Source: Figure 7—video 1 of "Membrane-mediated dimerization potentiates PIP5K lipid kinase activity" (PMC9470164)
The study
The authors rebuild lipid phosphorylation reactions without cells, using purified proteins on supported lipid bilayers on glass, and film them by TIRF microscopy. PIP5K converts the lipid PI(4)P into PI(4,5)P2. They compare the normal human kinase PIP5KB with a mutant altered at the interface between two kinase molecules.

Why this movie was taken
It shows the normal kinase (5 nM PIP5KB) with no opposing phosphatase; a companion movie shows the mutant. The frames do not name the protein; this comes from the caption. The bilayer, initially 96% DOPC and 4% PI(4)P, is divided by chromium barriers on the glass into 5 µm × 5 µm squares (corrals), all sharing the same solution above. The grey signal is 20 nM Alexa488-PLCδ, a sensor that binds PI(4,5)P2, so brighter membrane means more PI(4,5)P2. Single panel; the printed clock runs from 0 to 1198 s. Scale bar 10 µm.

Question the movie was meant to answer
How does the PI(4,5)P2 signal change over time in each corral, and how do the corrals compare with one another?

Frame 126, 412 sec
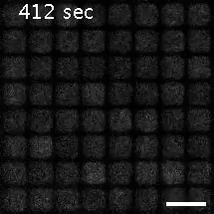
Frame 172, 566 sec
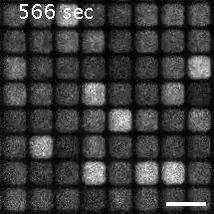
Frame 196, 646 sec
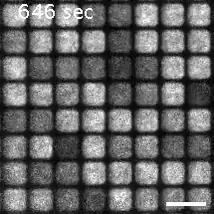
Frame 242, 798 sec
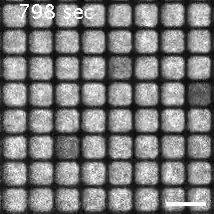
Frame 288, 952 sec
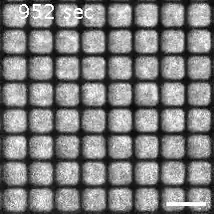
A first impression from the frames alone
Late corrals follow a slower rise, not just a delayed copy of the early rise. Seen: the late corrals brighten more gradually. The notes measure the last eight climbing less than half as fast as the first eight at the same half-way product level, and about 80-90 s against about 40 s for the last half of the rise. The fourth-row right-edge corral did not quite double from 412 to 566 s and the two tracked laggards gained only about 40% from 566 to 646 s, while the early corrals had sped up. Known: if each membrane held the same substrate and saw the same kinase solution, a chance delay alone would shift one common curve in time. Inference: rate is not set by product alone. One possibility is that converted corrals hold kinase and thin out the shared solution, so early winners slow the rest (indirect inhibition through the solution). The other is that late membranes have lastingly lower recruitment. At 5 nM there are only about 3 kinase molecules per cubic micrometre, so depletion is plausible if membrane density becomes high, but neither bound kinase nor chamber depth is shown.

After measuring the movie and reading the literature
Late membrane squares convert more slowly throughout
In this one movie, membrane squares that finish the PIP5K reaction late are not just delayed copies of the early ones: they are slower at the same product level, most were already slower before any square had converted, and they end slightly dimmer, but whether lasting differences between squares cause this is untested.

PIP5K makes PI(4,5)P2 and is drawn to it, so each corral should speed up as it converts. If corrals were identical apart from a chance delay, every trace would be one curve moved in time. In this movie they are not. All 8 of the last eight corrals, of 60 measured, take longer from 50 to 90% conversion than any of the first eight; the means are 77 and 41 s. A haze correction near the largest the dark grid intersections allow reduces this but does not remove it. The observation is confirmed, in one wild-type movie with no replicate. The mutant shows it weakly.

The slowing is 1.2-1.3-fold below 20% product, just over twofold at 40-70%, and 1.4-1.5-fold at the end.

On the cause, the decisive tests cannot be run here: resetting and rerunning the same array, continuous flow, labelled kinase. The reader offered depletion of kinase from the solution, or lasting differences between membranes. Depletion fits well: a shared falling rate describes all durations near the noise, and a one-parameter model predicts timing and slowness. But simulated corrals with fixed differences fit equally. Against depletion, 7 of 8 late corrals were already slower than the median before conversion, and the paper's binding curve implies about 5 bound kinases per µm², a few per cent of what a diffusion layer holds, where about 70% loss is needed. That estimate is inferred across preparations.

Lasting differences are favoured at about 50%. Early slowness predicts late slowness (rho 0.60), and late corrals end slightly dimmer: 14 of the latest 15 fall below the illumination trend, 13 of the earliest 15 above it. Several results count against this. Once half-rise time is known, plateau level hardly predicts rate (partial -0.23). In the mutant only 4 of the latest eight are dim, and its interior corrals show no significant link. A fixed rate per corral fits worse than a shared falling rate. Plateau is therefore a marker of lateness, not a shown cause. Chance dimerization, the paper's reading, keeps about 25%, although dwell times of seconds leave its long memory unexplained.

Figure 7B already plots the fan, with late traces visibly shallower, and the text places heterogeneity at higher product while calling initial and later rates 'quite homogeneous'. What remains new is modest: slower at equal product, slow before conversion, and dimmer at the end.

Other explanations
1. Kinase depletion through the shared solution: about 15%. Decisive tests (flow, larger volume, labelled kinase) cannot be run here.
For: one falling rate factor common to all corrals fits durations near the noise (RSS 560 on 522 dof). From levels at 470 s a one-parameter model (bound/free 2-3) predicts half-rise times to 13-16 s and last-eight 50-90% times of 63-71 s (observed 75); with none it predicts 41 s.
Against: simulated corrals with fixed differences and no depletion fit the same way, so the fit is not diagnostic. The binding curve (Kd 52 nM, n 2.1, about 750/µm² maximum) gives about 5 kinases/µm² at 5 nM; the catalytic rates give about 5-12. 5 nM is about 3 molecules/µm³, so an 80 µm diffusion layer holds about 240/µm²: a loss of a few per cent, where 65-75% is needed. This capacity estimate is inferred, from different preparations; hidden loss of active kinase would weaken it. Late corrals were already slow before conversion.

2. Chance kinase binding and dimerization with some slow memory (the paper's reading): about 25%.
For: half-rise SD 52 s in wild type, 20 s in the dimer mutant. Residual rates at separate product levels are mostly uncorrelated once time is removed, which speaks against a fixed per-corral rate beyond what time captures.
Against: seconds-long dwell; the stable plateau link.

3. ATP loss or kinase ageing: about 5% (1 mM ATP). Not excluded; the mutant slows only weakly with time.

4. Stray light or display as the whole cause: about 5%; a partial contributor at mid-rise.

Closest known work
Nearest: PMC9470164 (source; passages and figures opened). Same: corral-to-corral variation in wild-type PIP5K, strongest at higher product, reduced in D51R, attributed to chance dimerization. Left as new: late corrals slower at equal product, already slower before conversion in 7 of 8, and dimmer at the end in 14 of 15.

PMC8617498 (Lee 2021; passages opened). Same: PIP5K and PTEN in 5 µm corrals, low copy number, feedback, a constant solution reservoir. Differs: asks about corral size, and says for the PTEN corral assay that rates 'do not vary substantially from corral to corral'.

PMC11405805 (2024; searched inside for corral and depletion terms): no corral result found.

Hansen 2019, cited as first reporting trajectory variation: not found in the searches, not opened, so earlier reporting there is possible.

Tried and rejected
- Collapse by pure time shift: fails.
- Local coupling: no spatial clustering of lateness in either movie.
- Neighbour cross-talk: median coefficient 0.035 in nine laggards, though three of them gave 0.11-0.17, so small cross-talk in some is not excluded.
- Sensor depletion: early plateaus do not fall.
- Starting brightness as the cause: background does not track lateness (rho 0.08).
- Corral blur or edges as the cause of the plateau link: edge-to-centre ratio does not track lateness (rho -0.04).
- Separating depletion from fixed differences by curve fitting: simulations show it cannot be done.
- First extraction gave NaNs from masked corrals; not used.
- Figure 6-video 1 (50 nM labelled kinase): signal in product domains rises and does not fall; not a test of depletion at 5 nM.

